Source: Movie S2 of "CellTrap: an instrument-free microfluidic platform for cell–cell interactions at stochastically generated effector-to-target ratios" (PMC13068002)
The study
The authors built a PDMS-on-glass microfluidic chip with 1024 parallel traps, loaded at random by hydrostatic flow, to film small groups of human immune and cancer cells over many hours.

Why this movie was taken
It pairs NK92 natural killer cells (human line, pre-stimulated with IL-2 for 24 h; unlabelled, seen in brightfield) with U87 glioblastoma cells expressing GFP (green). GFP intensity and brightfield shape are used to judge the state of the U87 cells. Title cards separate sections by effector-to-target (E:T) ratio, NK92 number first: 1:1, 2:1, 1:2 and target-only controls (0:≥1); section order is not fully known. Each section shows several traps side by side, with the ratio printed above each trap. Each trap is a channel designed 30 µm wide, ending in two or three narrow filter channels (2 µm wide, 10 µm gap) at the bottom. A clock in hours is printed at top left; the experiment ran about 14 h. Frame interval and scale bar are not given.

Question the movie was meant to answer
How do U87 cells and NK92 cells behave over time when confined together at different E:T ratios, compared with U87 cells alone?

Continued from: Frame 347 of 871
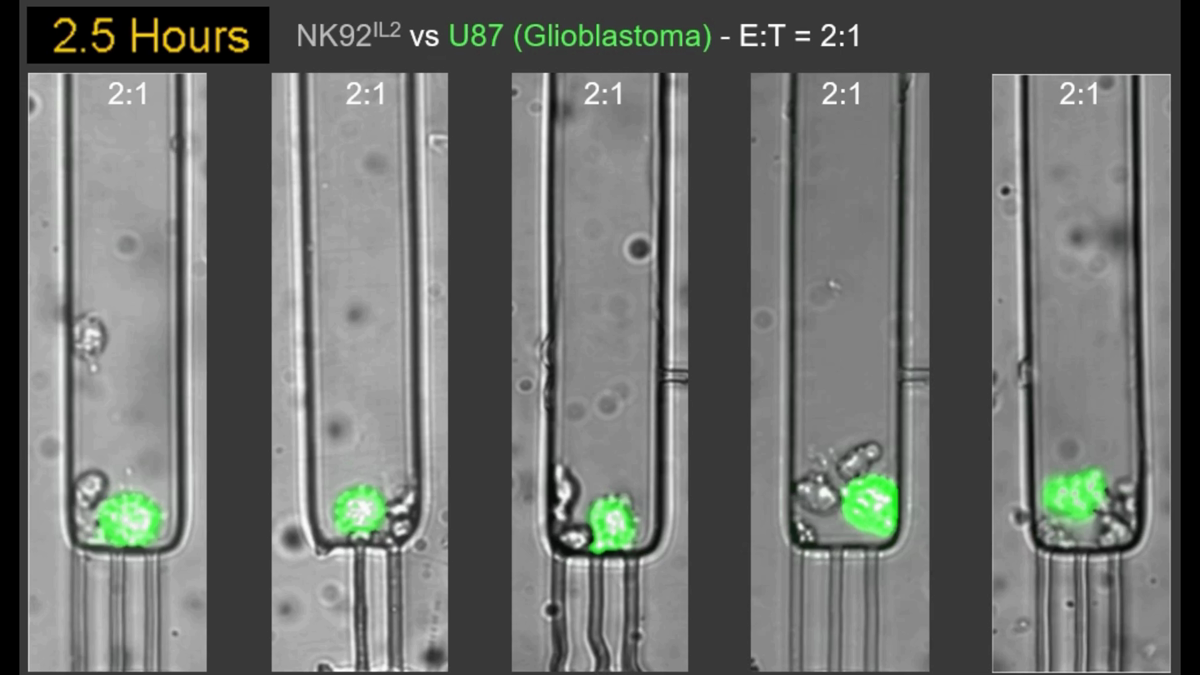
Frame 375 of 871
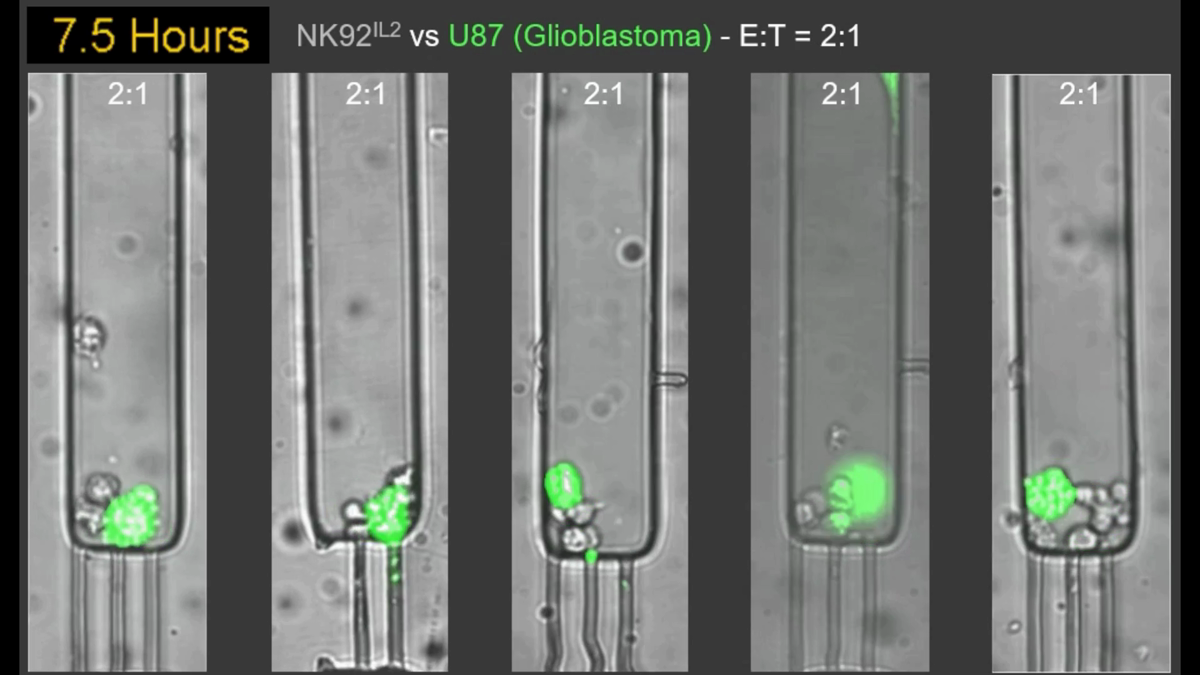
The fourth U87 cell is the first 2:1 target to fail: intact at 5.0 h, by 7.5 h it has a hazy, GFP-filled balloon beside small lobed remnants, the swelling seen in dying 1:1 targets. Focus has drifted there, which exaggerates the haze. All five 1:1 targets still held strong GFP at 7.5 h, so this death comes slightly earlier, but one cell cannot establish a benefit from a second killer. A GFP-filled process now enters high along the same wall, perhaps from another U87 cell, making that trap's ratio less certain.

The other four cells stay bright. The second pushes a long process into a filter by 5.0 h, then leaves separate beads there by 7.5 h, probably as the thin process retracts and breaks. The third moves up to the wall, leaving a GFP droplet at a filter. The fifth spreads into lobes, then contracts into a small, knobbly ball, either recoil or early apoptosis. The many round, unlabelled bodies beside it could be blebbing NK92 cells or GFP-poor U87 blebs.

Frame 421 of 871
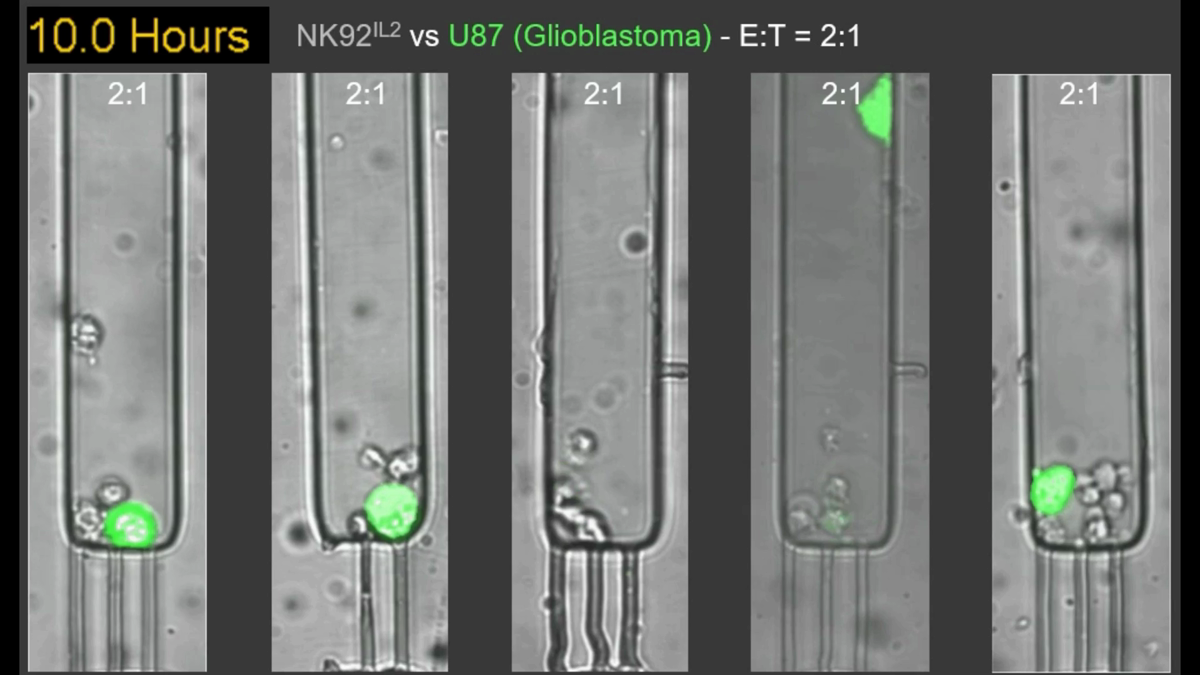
Two of the five U87 targets have now failed by 10 h, against four of five at 1:1, so a second killer has not visibly sped up killing. The third U87 cell, bright at 7.5 h, has lost nearly all its GFP, leaving granular, irregular bodies that mix debris with NK92 cells. Its filter droplet has faded too, perhaps because it shared leaking cytoplasm through a thin bridge. In the fourth trap the balloon is gone and only GFP specks remain, consistent with rupture after swelling.

The other three targets keep GFP but lose their knobbly surfaces. The first and fifth become compact and smooth; the second becomes a rounder, paler sphere, possibly swelling and diluting its GFP. Smoothing preceded one 1:1 death, but could also be a calmer cortex.

The process high in the fourth trap is now a bright, spread U87 body. Its survival away from the killers argues against a uniformly lethal medium, though its exposure to light and confinement is unknown.

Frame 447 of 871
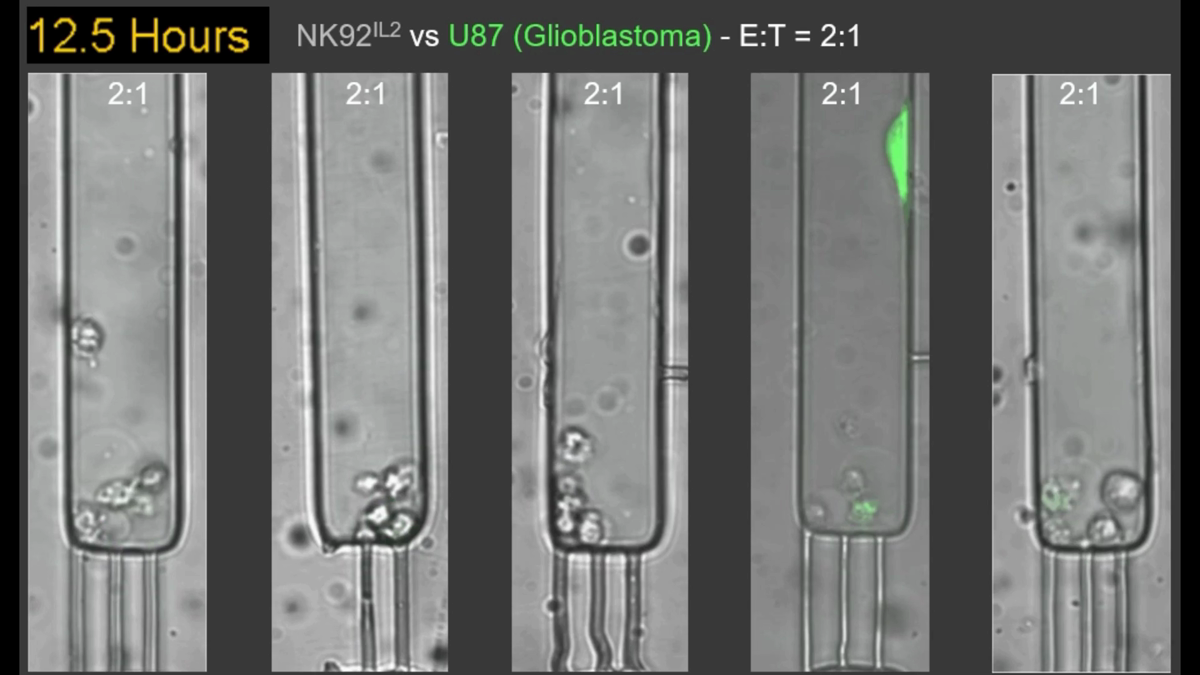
The remaining three U87 targets die between 10 and 12.5 h, so all five 2:1 targets next to NK92 cells have now failed, the same endpoint as at 1:1 and no sooner. The first leaves granular remnants and thin, nearly GFP-free balloons, consistent with swelling followed by leakage. The second is replaced by refractile bodies without visible GFP, and the fifth by a faintly fluorescent residue. All three were smooth at 10 h, so smoothing now looks more like a pre-lytic stage than the calmer cortex I offered.

In the first trap, the distant NK92 cell stays put on the wall while the target dies, so it probably took no part. Two other unlabelled bodies had been lying against that target, however, so its death does not show that one engaged killer was enough.

The extra U87 cell in the fourth trap remains bright, stretches into a spindle along the wall and moves roughly 20 µm toward the dead target. This adherent, apparently migrating cell strengthens the case for local killing, but target-only traps must still test confinement and light.

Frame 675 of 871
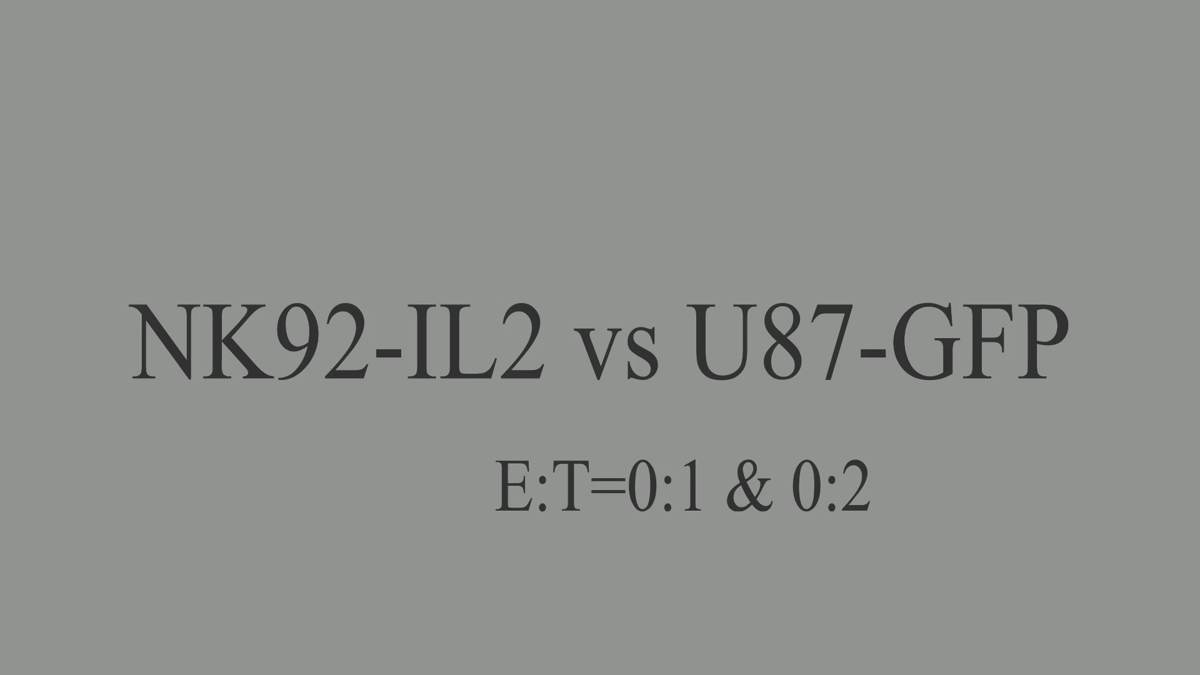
The killers face two targets in the 1:2 traps, or nominally outnumber one in the 3:1 traps, and neither setting changes the timing much. All the U87 cells hold strong GFP through 7.5 h. In the first 1:2 trap, the larger U87 cell smooths, then collapses between 7.5 and 10 h into a small, dim, granular remnant. The smaller one on the wall stays bright through 12.5 h although granular unlabelled bodies lie within a cell's width of it. An unlabelled cell there breaks into vesicles by 2.5 h, so killers may be failing before they reach a second target. In the second 1:2 trap both U87 cells remain bright, one of them paler at 12.5 h. No killer is therefore seen to kill twice at 1:2.

In the first 3:1 trap, the U87 cell is lifted away from the filters, becomes a smooth ball, and balloons between 10 and 12.5 h, no earlier than with one killer. The other two 3:1 traps each hold two GFP-filled bodies, so their ratios are uncertain. In one, both bodies balloon and empty by 10 h; in the other, one balloons by 10 h while its neighbour keeps its GFP through 12.5 h. Extra killers thus do not guarantee early or complete killing.

The title card now announces U87 cells alone, singly or in pairs (0:1 and 0:2). Retained GFP through 12.5 h would support NK92 killing; ballooning would point to confinement, light or medium.

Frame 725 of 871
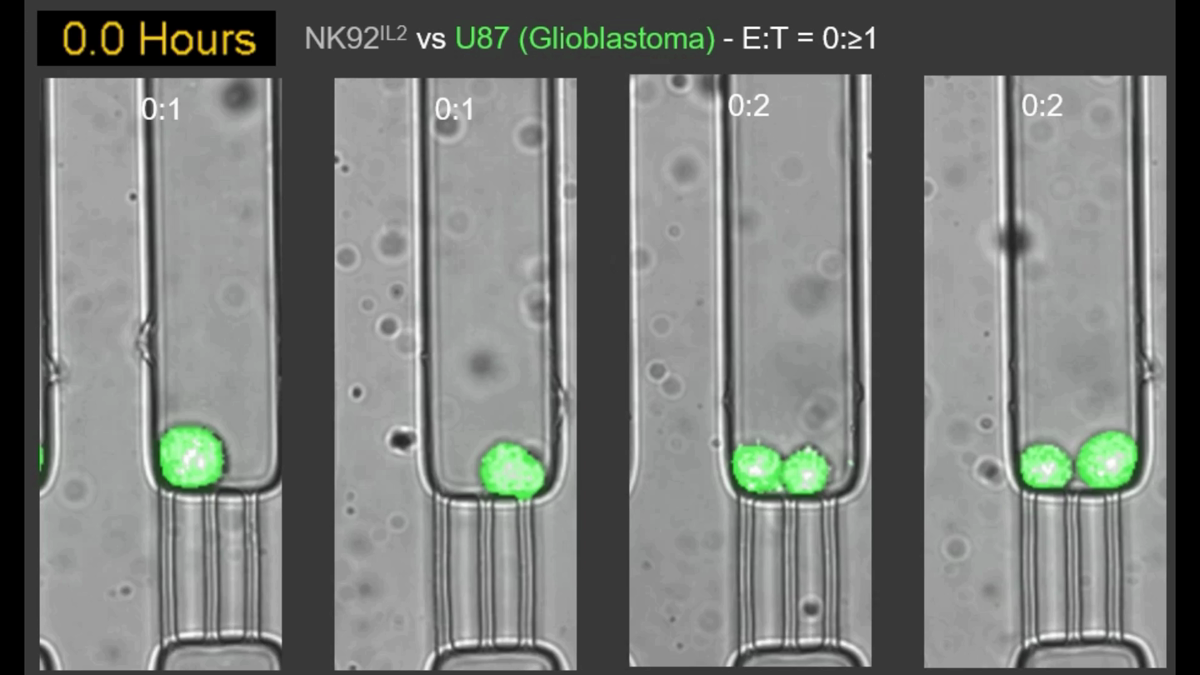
The six U87 cells start as sealed, unspread cells with no killer beside them: each holds strong GFP and sits rounded against the filter end, and no NK92-like body is visible in these traps. They begin in much the same state as the 1:1 and 2:1 targets, so later differences can be compared fairly, though with only six controls in four traps.

Their surfaces are also finely knobbly, most clearly in the first pair. Blebs at 0.0 h therefore do not need NK92 contact. This further weakens the early-hit idea for the fourth 1:1 cell and favours cortical contraction after detachment and loading.

None sends a long extension into the filters, so these cells were probably pushed less hard than some earlier targets. The first pair touches and the second nearly does, providing a test of crowding by another U87 cell. Survival cannot be judged yet; spreading with retained GFP would show recovery.

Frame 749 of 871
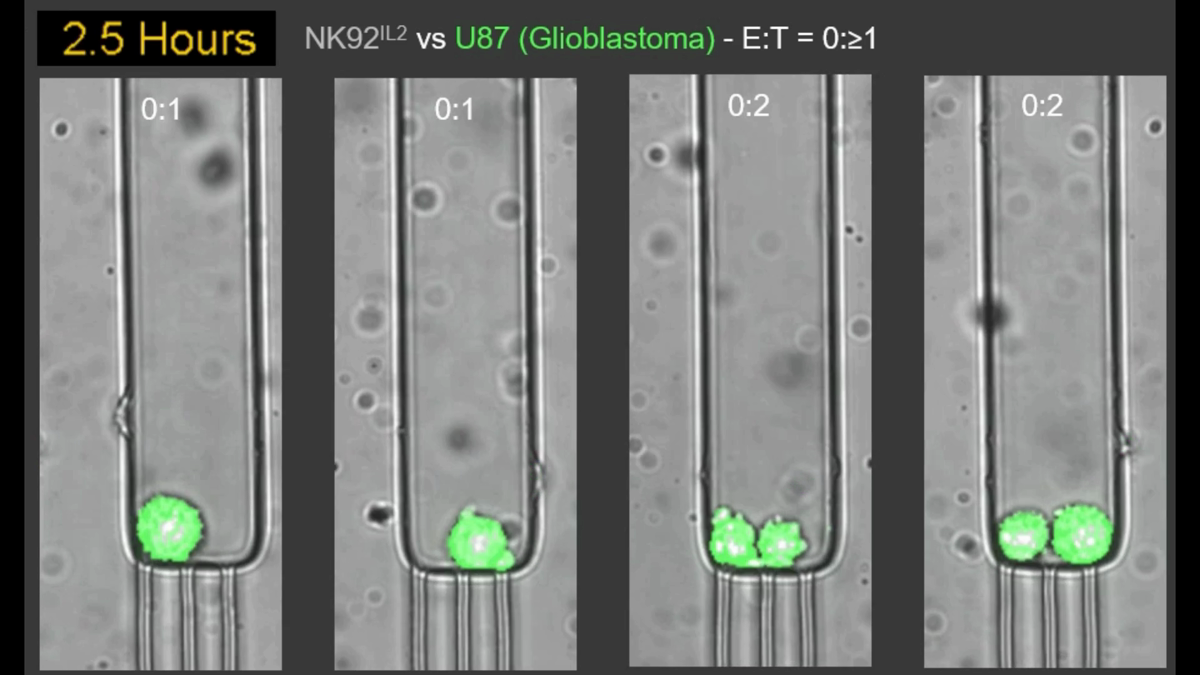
The U87 cells keep blebbing without any killer present, and all six hold strong GFP at 2.5 h, so their membranes remain largely sealed. Blebbing is most marked in the second single cell, which pushes out rounded lobes on opposite sides, and in the first pair, where one cell becomes irregular and its neighbour grows coarse knobs. The other single cell and the second pair stay round and finely knobbly.

The likely cause is a contractile actomyosin cortex that lifts small patches of membrane while adhesion to the substrate is still weak. This strengthens the view that early knobbly surfaces in the NK92 traps were not a sign of attack.

None of the controls has spread or migrated away from the filter end, so the recovery I expected has not yet begun, and confinement or light stress remains possible. Retained GFP here does not yet separate the hypotheses, because killer-exposed targets were also intact at 2.5 h. The decisive window is still 7.5 to 12.5 h.

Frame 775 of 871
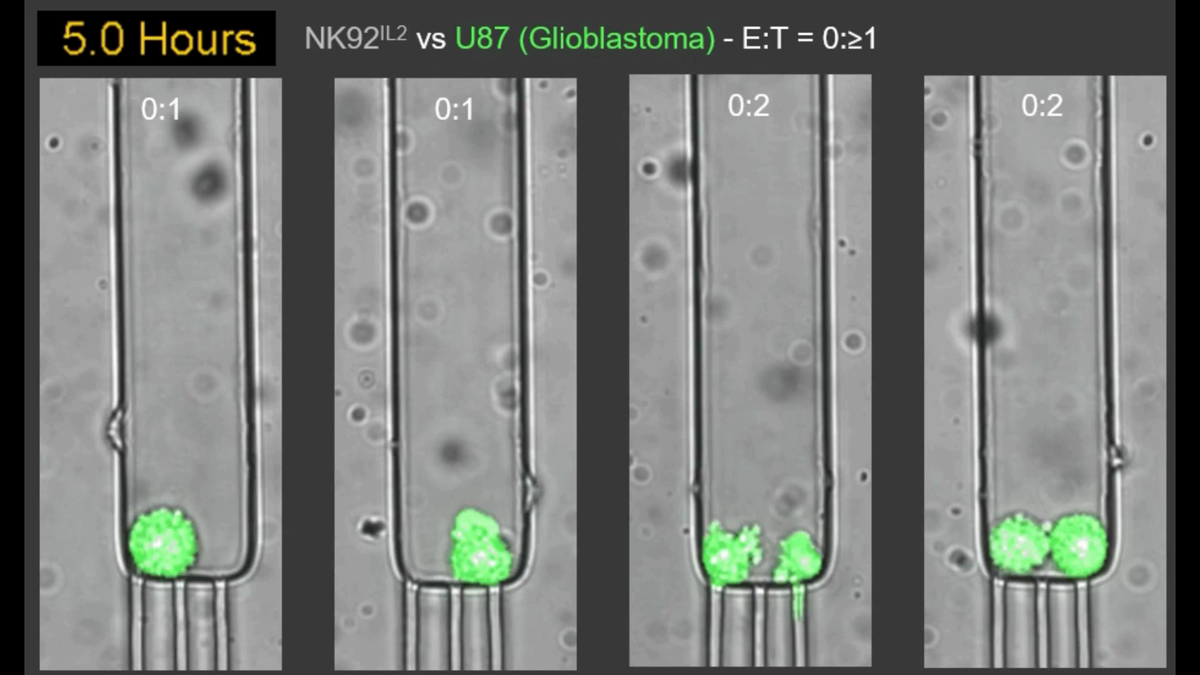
The U87 cells begin to act on their surroundings without a killer, and all six keep strong GFP at 5.0 h, so none shows gross membrane rupture.

The first pair separates: one cell shifts into the corner and sends a GFP-filled process several micrometres into a filter, while its neighbour grows a beaded, branching cluster of projections into the gap. Active protrusion and new adhesion probably drive this, though residual flow could draw cytoplasm into the filter. Because this process was absent at 0.0 and 2.5 h, filter entry needs neither NK92 contact nor the initial loading push, which makes my loading explanation for the fifth 1:1 cell less certain.

The second single cell replaces its opposing lobes with one broad lobe pointing away from the filters, either a large bleb or early polarisation. The other single cell stays round. In the second pair, the smaller cell looks broader and slightly paler, perhaps flattening or mildly swelling. Full spreading is still absent, and killer-exposed targets were also bright at this time.

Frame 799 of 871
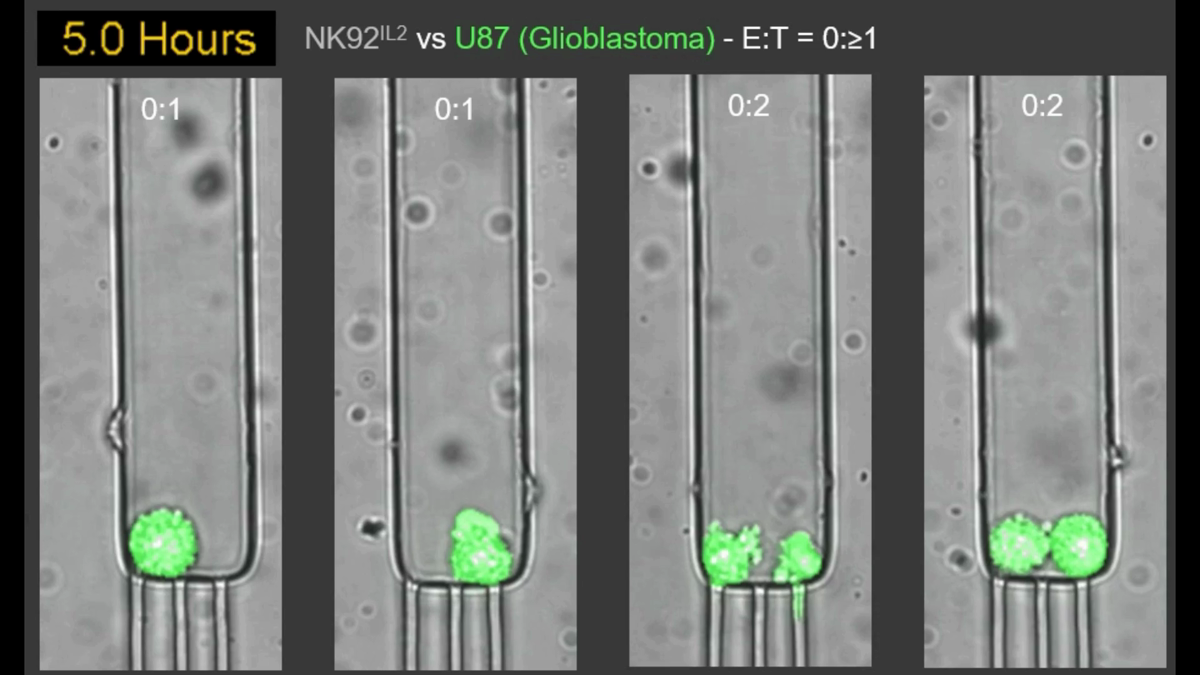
The U87 controls show no new behaviour here: the clock stays at 5.0 h and all six cells keep the same outlines, blebs and GFP, so this is the same time point held on screen. It adds no survival time, and the 7.5 to 12.5 h window in which killer-exposed targets failed is still untested.

The held view does sharpen one reading. In the second single U87 cell, the broad lobe facing away from the filters is smoother and more evenly GFP-filled than the knobbly, granular cell body. That fits a large bleb filled mainly with cytosol, though a thin early protrusion remains possible. Because no NK92 cell is visible there, a large smooth lobe alone is not specific to NK92 attack, which weakens my use of smooth lobes as an early warning of killing. Whether this cell withdraws the lobe or balloons and loses GFP will be the more telling result.

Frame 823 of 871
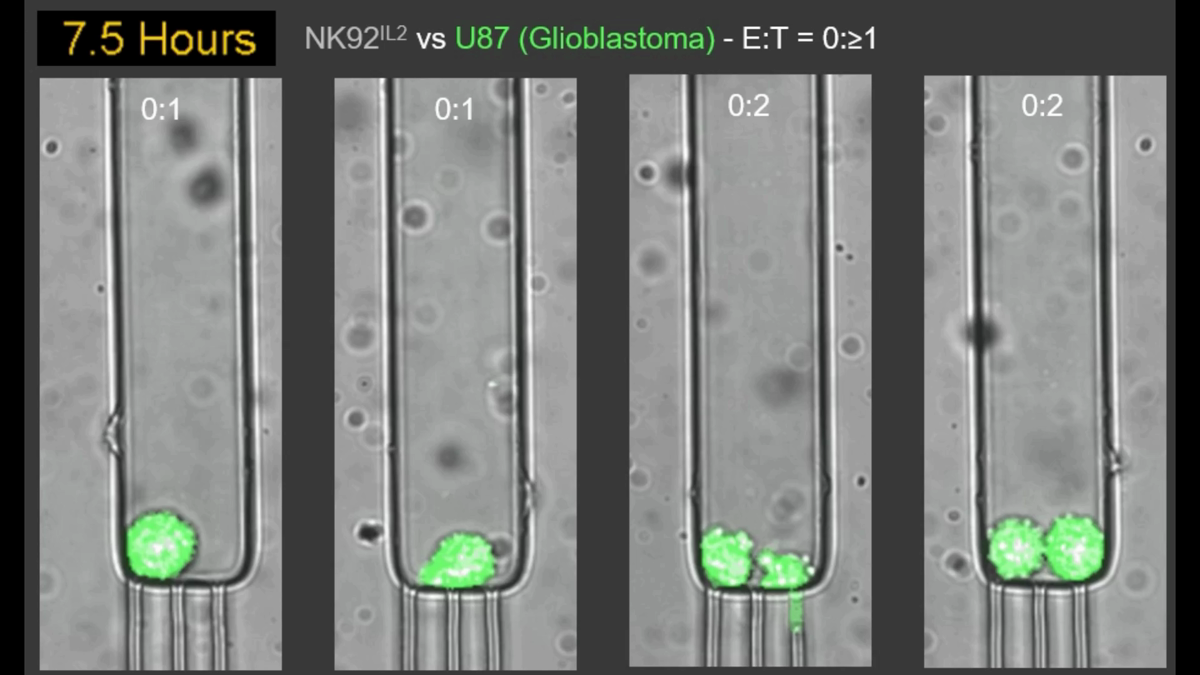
The U87 cells without killers are remodelling rather than lysing: all six keep strong GFP at 7.5 h, with no balloon or leakage. The second single cell has withdrawn its broad lobe and become a low dome with a tapered edge along the filter end. This reversibility supports the bleb reading, and the taper is probably early adhesion and polarised spreading. The smooth, unlabelled body beside it, about 5 µm across, has been there since 2.5 h, so it is not left over from that lobe; it is smaller than the NK92 cells seen earlier and is probably debris.

In the first pair, one cell pulls in its branched projections and becomes compact with a few blebs. Its neighbour flattens into a lobed, beaded body while its GFP-filled process reaches farther into the filter, so cytoplasm is probably shifting into the channel. Active invasion or residual flow could do this, and this cell looks the most at risk.

The other single cell stays round. The second pair's smaller cell does not swell further, which weakens my swelling suggestion. All 1:1 targets were also bright at 7.5 h, so 10 h is the real test.

